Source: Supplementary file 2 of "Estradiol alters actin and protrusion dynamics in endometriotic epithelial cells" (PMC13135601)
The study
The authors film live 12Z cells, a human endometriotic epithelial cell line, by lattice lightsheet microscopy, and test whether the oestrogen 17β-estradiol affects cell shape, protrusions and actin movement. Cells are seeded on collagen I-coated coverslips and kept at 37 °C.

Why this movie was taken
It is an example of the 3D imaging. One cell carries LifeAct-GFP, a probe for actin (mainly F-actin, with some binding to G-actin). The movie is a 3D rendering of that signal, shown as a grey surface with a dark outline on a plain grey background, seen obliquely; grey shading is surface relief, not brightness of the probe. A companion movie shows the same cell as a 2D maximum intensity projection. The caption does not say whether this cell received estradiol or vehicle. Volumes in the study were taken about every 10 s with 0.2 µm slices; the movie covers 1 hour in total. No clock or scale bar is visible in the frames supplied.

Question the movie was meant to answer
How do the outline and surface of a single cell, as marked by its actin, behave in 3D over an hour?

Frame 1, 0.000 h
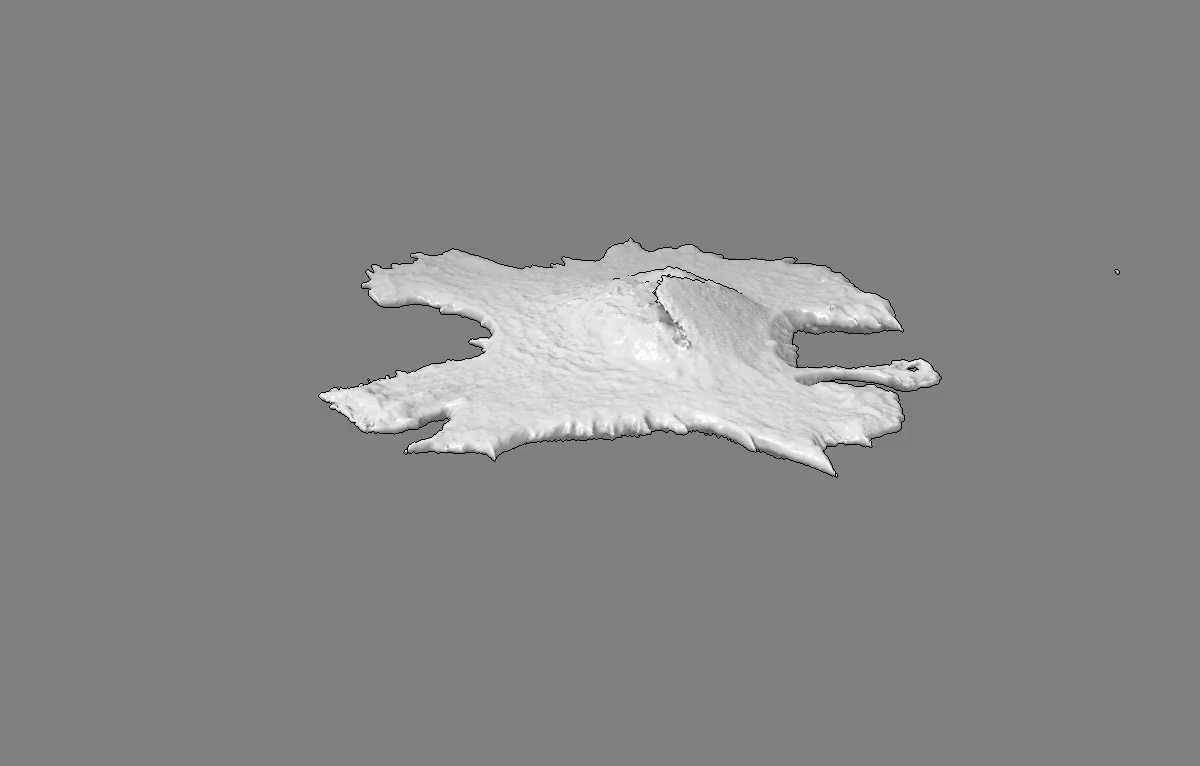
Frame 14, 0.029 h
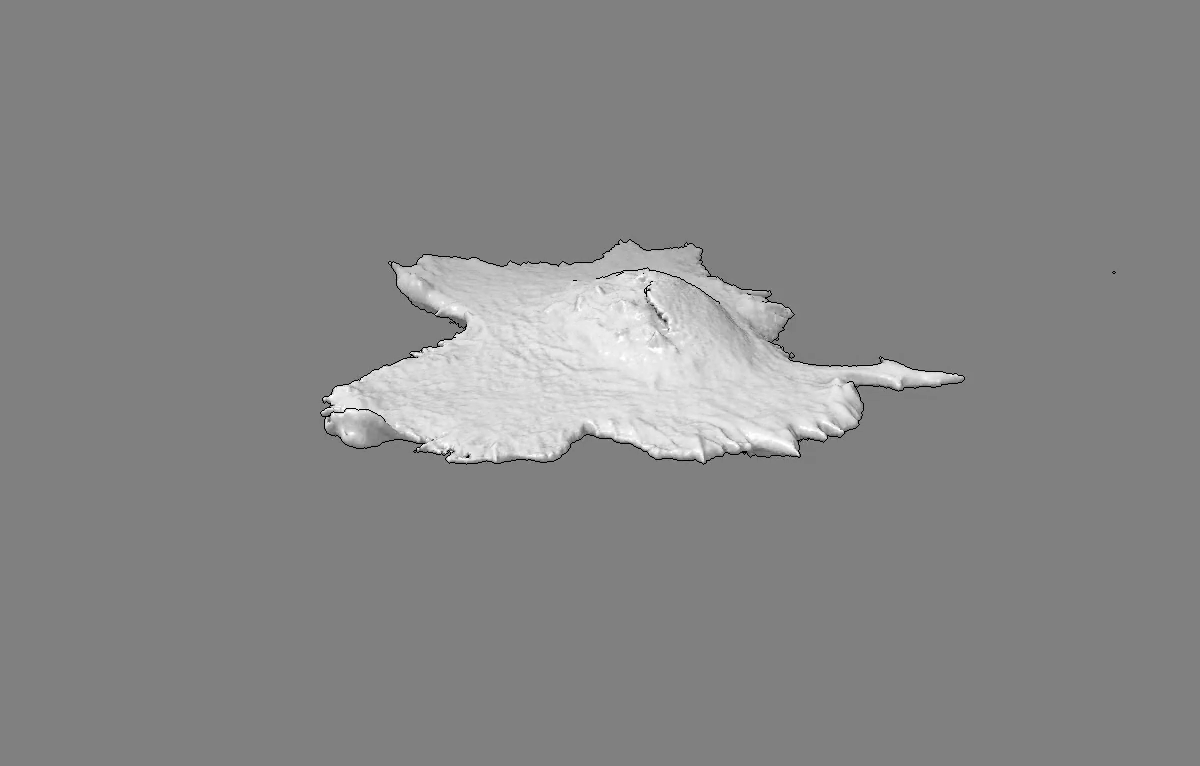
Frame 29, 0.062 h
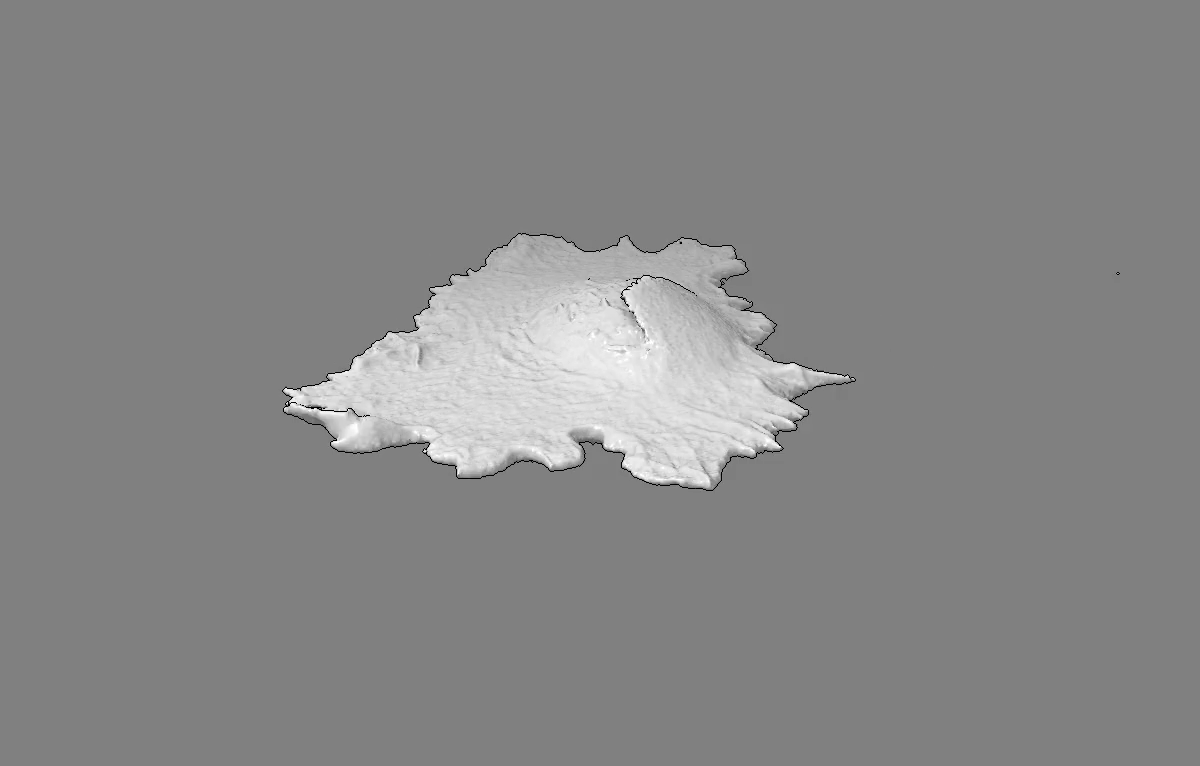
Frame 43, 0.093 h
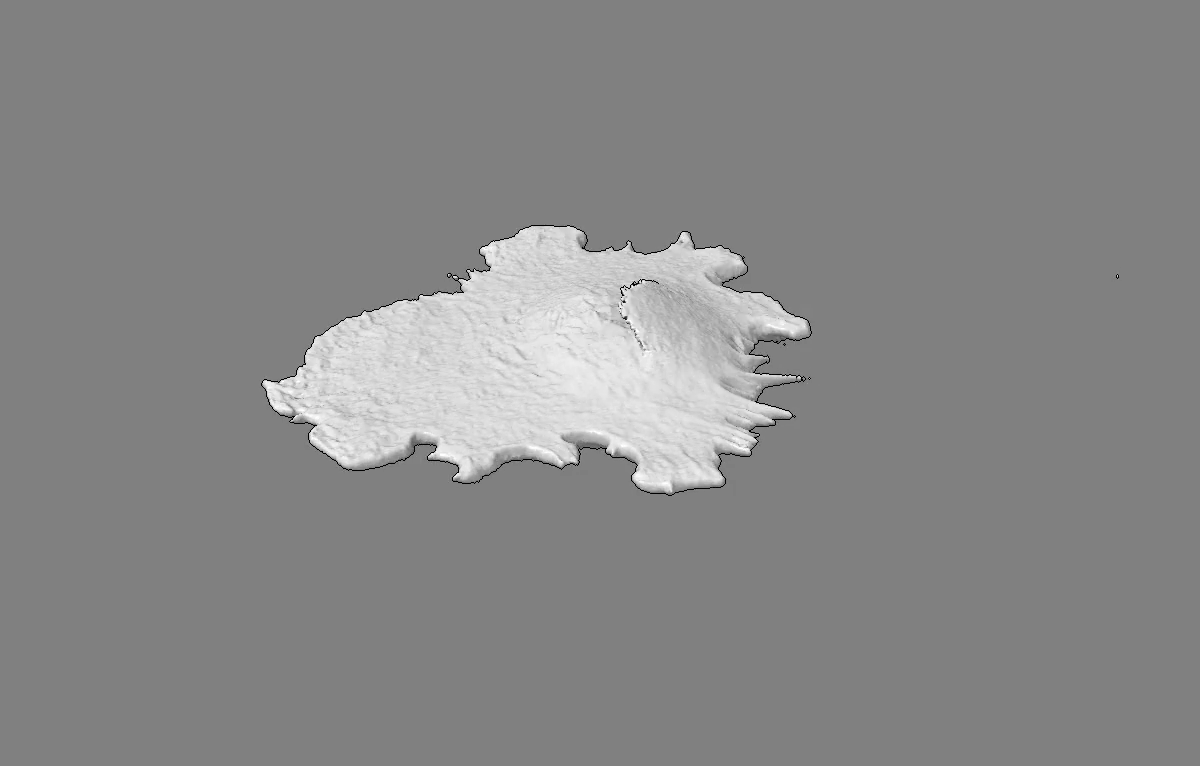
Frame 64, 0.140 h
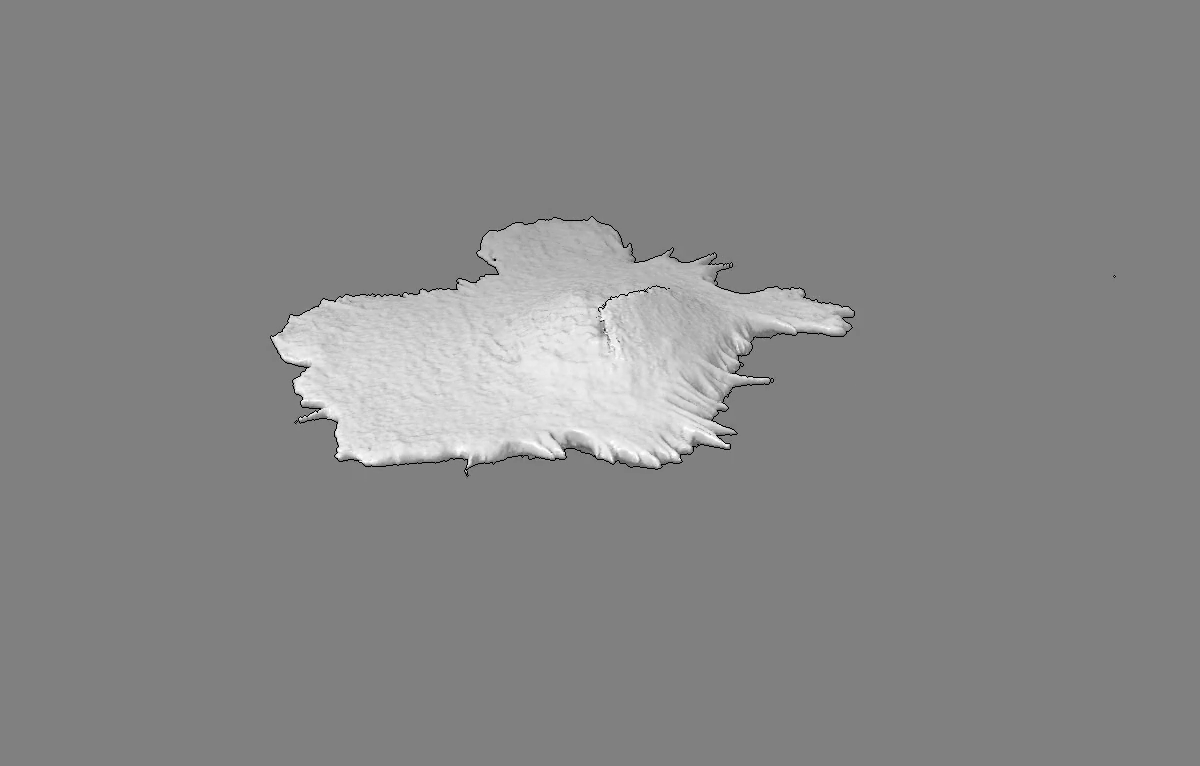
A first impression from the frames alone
The summit step faces the eventual front from the start, fades during the counter-fan, and returns when the cell moves. Seen: in the early frames the mound has a smooth slope toward the flank that later becomes the rear and a ragged drop toward the eventual front. This step is clear while the first lamella spreads (frames 26-65). It shrinks to pits and scattered relief while the opposite fan grows and persists (about frames 103-191). It reappears with the same orientation during translocation (frames 219-232) and dominates again from about frame 309 to the end, despite breaking up around frames 245-296. The notes treat it mainly as missing LifeAct signal. That may be right, but patchy signal alone does not explain one constant orientation or loss during the opposite bias. Inference: apical or perinuclear actin may be enriched on the rear side of the nucleus, as a polarity marker or memory that outlasts reversals at the edge. A fixed direction of illumination or missing surface could also set the orientation.

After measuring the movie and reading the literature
Step over the nucleus fades during opposite spreading
In a 3D rendering of one crawling endometriosis cell, a step over the nucleus faces the side that later leads and vanishes for about five minutes while the opposite edge spreads; its cause, whether rear contraction, a lasting direction signal or the optics, cannot be settled from this one cell.

The decisive tests cannot be run: there are no raw volumes, membrane or nuclear markers, or cells moving in other directions. Everything below concerns one cell.

The mound over the nucleus is smooth on the side that becomes the rear and drops in an overhanging or ragged step on the side that becomes the front. This is seen at frames 1-65, about 200-232 and 309-451, always facing the same way. Near-total absence is shorter than first described, frames 108-138, about five minutes. Fading begins before the opposite fan appears, and a partial ridge is back by about 165-190, before the fan has gone.

The companion movie shows the same cell from above. One projective map aligns the two frame for frame (3.5 px), so the 451 frames cover about 75 min. With it, the step crosses the middle of the nucleus and the late granular ball is at the nucleus.

The ring of LifeAct around the nucleus is brighter at the rear in 360 of 360 frames. The excess falls from 0.67 to 0.11 (log2), touching zero at frame 108, and recovers to 0.68. In 3 of 3 episodes of rear protrusion the ratio and the step both fell; in retraction they rose in only 3 of 5. Around the cell, 22 of 24 directions brighten near the nucleus as the edge comes in. Pooled correlations place the change 10-30 frames after edge motion (r 0.66 and 0.60), but a 15-frame delay agrees in only 3 of 8 episodes, so an order of events is not established. Frames 65-84 run the wrong way: the rear retracted 58 px while ratio and step fell.

I favour, at about 0.45, a threshold surface held up by a thick, bright, retracted rear and broken where signal over the nucleus is thin. Against it, brightness over the nucleus itself does not track the step. The optical rival is serious: mean asymmetry is stronger along the image x axis than along the migration-like axis (0.55 vs 0.45), and light-sheet shadowing is known. Memory is neither shown nor excluded: the bias never inverted, but it fell to near zero in the one large reversal and did not predict later motion.

The full paper and all five figures were checked. Fig. 2f displays the ridge without comment. Rho and myosin activity at retractions and rearward nuclear mass are known in other cells. What is left is a modest description: a rear-biased ring that fades and recovers without inverting.

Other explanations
1. Light-sheet direction, nuclear shading or haze sets the side, about 0.27. For: the mean asymmetry is largest along the image x axis (0.55 at 0 deg; 0.54 toward 150 deg bright) and smaller along the migration-like axis (0.45 at 30 deg); bright direction 172-188 deg in much of the movie. Against: the ratio varies from near 0 to 0.86 with cell state, the direction drifts to about 146 deg late, the step moves with the nucleus. The sheet axis in the image is not stated.
2. Polarity marker or memory in apical actin (first reader), about 0.18. For: the asymmetry weakens but never inverts (360 of 360 frames; dipole 146-193 deg), also through the longest rear protrusion (113 px). Against: it falls to near zero then; the ratio does not predict later edge bias (r -0.03 at +20 frames, -0.26 at +30). One strong reversal only, so neither side is tested.
3. Real relief: nucleus bulging at the front of a steep rear slope, about 0.07 as sole cause; contributes late (ball at 309-360).
4. Cut edge of the imaged volume, about 0.03. Flat caps that look clipped appear in Fig. 2a, b, g, but here the summit travels with the nucleus and no level plane is seen.
Late strengthening may also reflect cell shrinkage: the paper notes loss of area after about an hour, possibly photosensitivity; MIP area falls by about 40%.

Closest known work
Nearest opened: PMC11378911 (passages): in single randomly moving endothelial cells Rho is enriched in retractions and absent from protrusions, with delayed myosin II. Same: a contractile signal tied to local retraction. Differs: reporters near the edge, not LifeAct beside the nucleus in 3D.
PMC7463699 (passages): spreading fibroblasts form a stable rear with nucleus and mass rearward. Same: rear-shifted profile. Differs: no step or reversal over the nucleus.
PMC5974301 (passages): perinuclear actin cap, nuclear height and re-orientation in front-rear polarisation. Differs: no rear-half versus front-half measure in passages read.
PMC7747899 (passages): shadow artefacts in light-sheet imaging; bears on rival 1.
Abstracts only: PMC4598863, PMC9120458, PMC7195445.
Left as new: only a description, in one cell, of the rear-biased ring weakening to zero and recovering without inverting.

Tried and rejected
Time stretch of the main movie to 60 min: 14.7 vs 3.5 px. Brightness over the nucleus as direct cause of the step: no positive relation. Zero-lag step versus edge bias: 0.15-0.18, not significant. Event-by-event delay: 3 of 8, not supported. Cell area: r -0.48 with dark pixels, 0.03 with extent. Spliced or repeated frames: none. Height could not be measured from one oblique rendering. Nuclear centres were read by eye every 15 frames and interpolated; sensitivity to this was not tested. Frames 361-451 have no MIP.

